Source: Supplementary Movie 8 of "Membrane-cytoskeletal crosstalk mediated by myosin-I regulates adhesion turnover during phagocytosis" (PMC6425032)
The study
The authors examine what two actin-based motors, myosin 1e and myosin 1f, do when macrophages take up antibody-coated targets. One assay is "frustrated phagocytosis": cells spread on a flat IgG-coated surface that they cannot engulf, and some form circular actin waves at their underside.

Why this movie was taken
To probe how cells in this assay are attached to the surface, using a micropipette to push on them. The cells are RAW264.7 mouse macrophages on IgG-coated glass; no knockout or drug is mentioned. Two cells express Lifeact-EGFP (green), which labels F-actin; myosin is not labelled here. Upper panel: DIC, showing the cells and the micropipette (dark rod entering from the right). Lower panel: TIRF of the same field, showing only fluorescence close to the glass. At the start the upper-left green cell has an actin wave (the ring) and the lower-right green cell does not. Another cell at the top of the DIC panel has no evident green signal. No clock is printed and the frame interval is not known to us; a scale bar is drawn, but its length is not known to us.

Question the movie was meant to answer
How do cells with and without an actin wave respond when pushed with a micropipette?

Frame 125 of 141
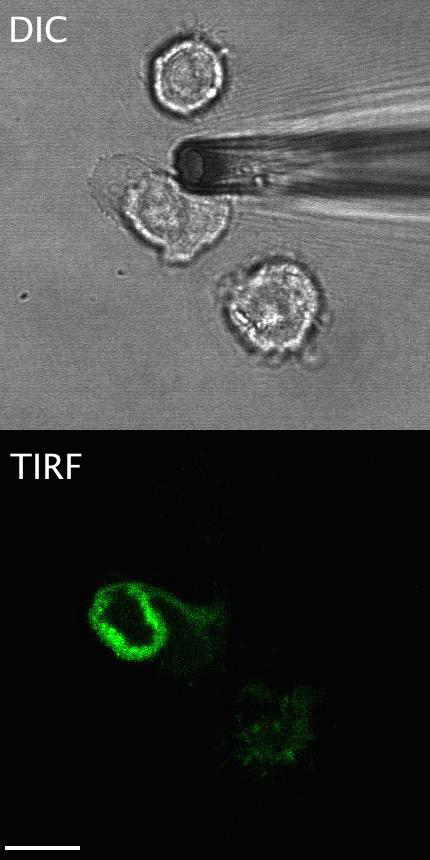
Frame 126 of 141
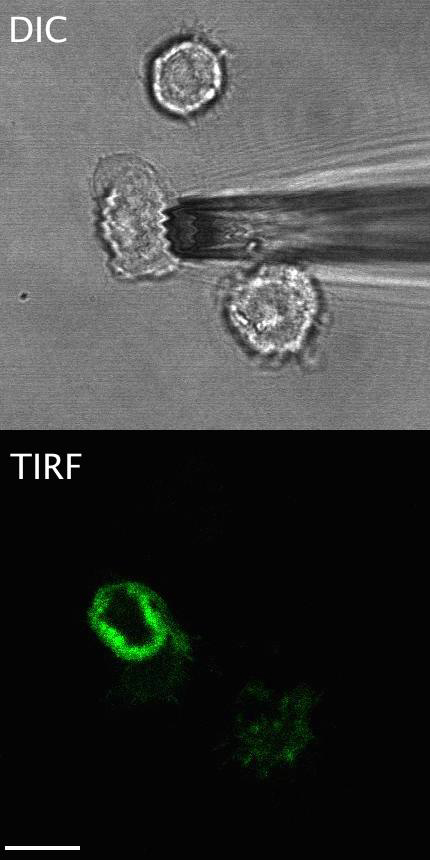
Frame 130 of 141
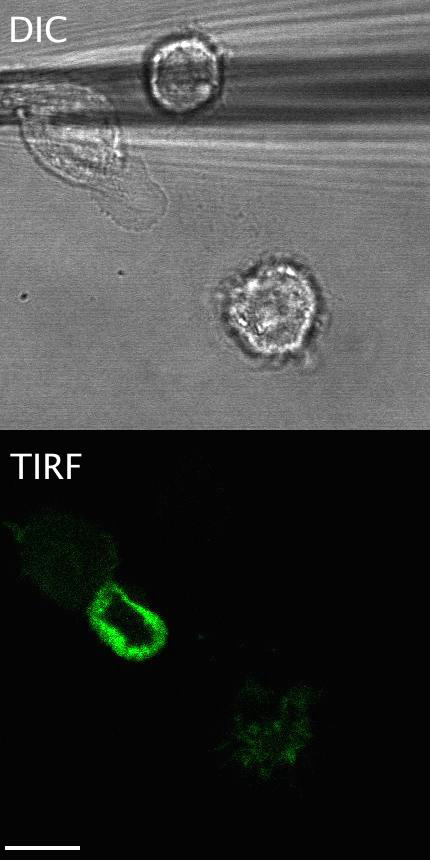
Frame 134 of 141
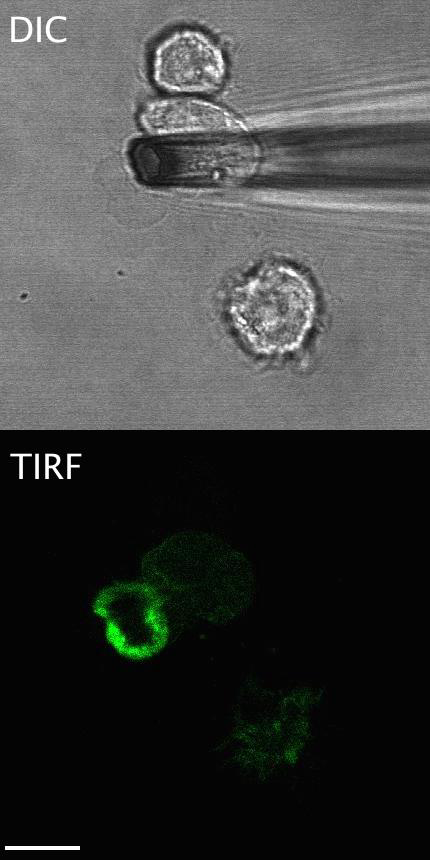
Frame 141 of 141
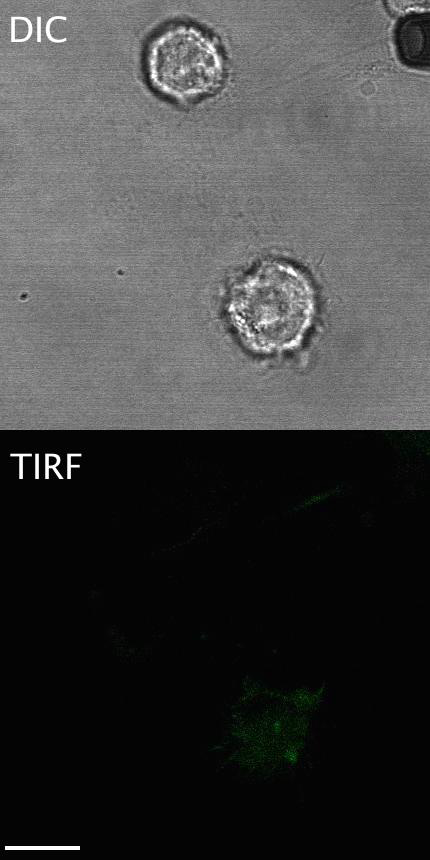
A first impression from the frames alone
The ring breaks within itself while its distal arc stays on the glass. Seen: a notched flank at frame 134 is followed by an open ring. By frame 137 the body-side portion is a stretched strand trailing the body, and a curved distal piece sits where the ring was. Inference: actin-actin or actin-membrane links failed before the basal bonds under that arc, so the weak link was the network and not the adhesion. Because the study concerns myosins that link membrane to actin, the layer that fails could be informative.

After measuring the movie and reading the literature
Torn actin ring leaves a fading arc
In the one macrophage filmed being torn off antibody-coated glass, its actin ring split, the body-side part was dragged away as a strand, and the far arc stayed in place and faded within a few frames, but the pipette tip had just passed over the part that was lost, so the cause of the split is untested.

What cannot be tested comes first. Only actin is labelled, there is one rupture, no force is recorded, and the pipette tip crossed the ring as it broke. Which layer failed, and whether tension or the tip caused it, stays open.

A macrophage spread on antibody-coated glass grips it through a ring-shaped actin wave. The ring held while the body was pushed to the lower right and far left, then gave way in the last frames. In this event, 1 of 1, the ring is closed at frame 133, notched at 134, open at 135, and by 136 divided into a strand trailing the body and a curved arc. The arc moves 0-1 px through frame 139, while the pipette carrying the body travels about 166 px between 134 and 138. So part of the distal arc kept its hold on the glass after losing its connection to the rest. That much of the first reading is supported.

The wider reading, that the network and not the adhesion was the weak link, is not secured. By frame 135, 41% of ring pixels had gone, on the body side, and the arc itself lost half its signal at separation. Failure was therefore mixed. A straight sweep of the tip between its positions at 133 and 134 covers 83% of lost pixels and 5% of kept ones. That path is assumed; at 133 a similarly sharp pipette overlay the ring without dimming it, and the flank shifted toward the body before opening, which favours tension. The DIC edge still followed the arc at 135, a mild hint that membrane stayed with actin.

The stranded arc then faded in place, halving about every frame, while the neighbouring cell and the body changed little. This excludes bleaching and focus. The right end faded faster and the dragged strand also dimmed, so partial lifting remains possible beside probe escape or disassembly. A suspected DIC residue failed its strictest control. The one waveless cell left no diffuse signal on its vacated side, though small specks remained.

The paper says that wave-bearing cells resist detachment until ripped off; I found no description of the tear, and Figure 3 has no panel of this test. Shearing cells to leave ventral structures behind is an established preparation. What remains new is one live example of where such a ring parts. It deserves repeating with the tip kept clear of the ring.

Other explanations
1) Tensile failure of the actin network alone, adhesion stronger throughout (first reader): 0.25. For: the retained arc did not slide. Against: 41% of ring pixels on the body side left as well, and half the arc's signal left at separation; load and tip path coincide.
2) Clean actin-membrane delamination: 0.1. For: myosin 1e/f link these layers (source paper). Against, mildly: the DIC rim still followed the retained arc's outer margin at 135. Untested without a membrane label.
3) Arc lifting or peeling out of the TIRF field rather than losing actin: 0.25. For: TIRF cannot separate the two, the right end faded faster, and no DIC film passed the strict control. Against: shape and position held while dimming; a weak bright rim remained in the 139-141 average (2.4 vs at most about 1.3 in shifted controls).
4) Bleaching, focus drift or frame artefact: under 0.03.
5) Any moved cell leaves such a remnant: 0.05. The waveless cell's vacated left side fell to 4.05 against background 4.0, n = 1 cell, moved with less evident force; small specks did remain between the cells.

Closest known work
Nearest, opened: PMC6425032 (source). Same: this very rupture is filmed and described as ripping off. Left as new: where the ring splits, the stationary arc and its fade.
PMC6858452 (opened, methods passage): brief sonication yields ventral plasma membrane preparations from cells with podosomes. Same: force removes the body and leaves ventral structures. Differs: deliberate shearing, no live Fc-receptor ring, no fading arc.
PMC9329332 (opened, searched terms): phagocytic podosomes on IgG patterns; only cell-harvest hits.
PMC13142426 (opened, passages): myosin 1e/f in phagocytic podosomes; no mechanical detachment in passages found.
PMC12111861 (opened, passages): actin-wave review including adhesive F-actin waves; no detachment test found.
PMC2851664 (abstract only, not opened): Dictyostelium waves recover actin after bleaching in under 10 s.
From memory, unchecked: footprints ripped from migrating fibroblasts.

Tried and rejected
Bleaching, defocus and duplicate frames as causes of the fade: rejected. Arc sliding before rupture: not seen. Remnant as a general residue of moved cells: no diffuse signal at one vacated side, though specks remained.
Went against my reading: DIC texture in the footprint showed no excess over controls. DIC edge persistence looked positive against shifted controls in the average and at 139 and 141, but not at 137, 138 or 140, and failed the same-place blank-glass control, 0.33 vs 0.36 +/- 0.19. Uniform fading is not strictly true. Half the arc's signal went at separation. The strand dimmed too.
Sampled frames of Movies 13 and 15 show wave remodelling without comparable severing; not a real test.

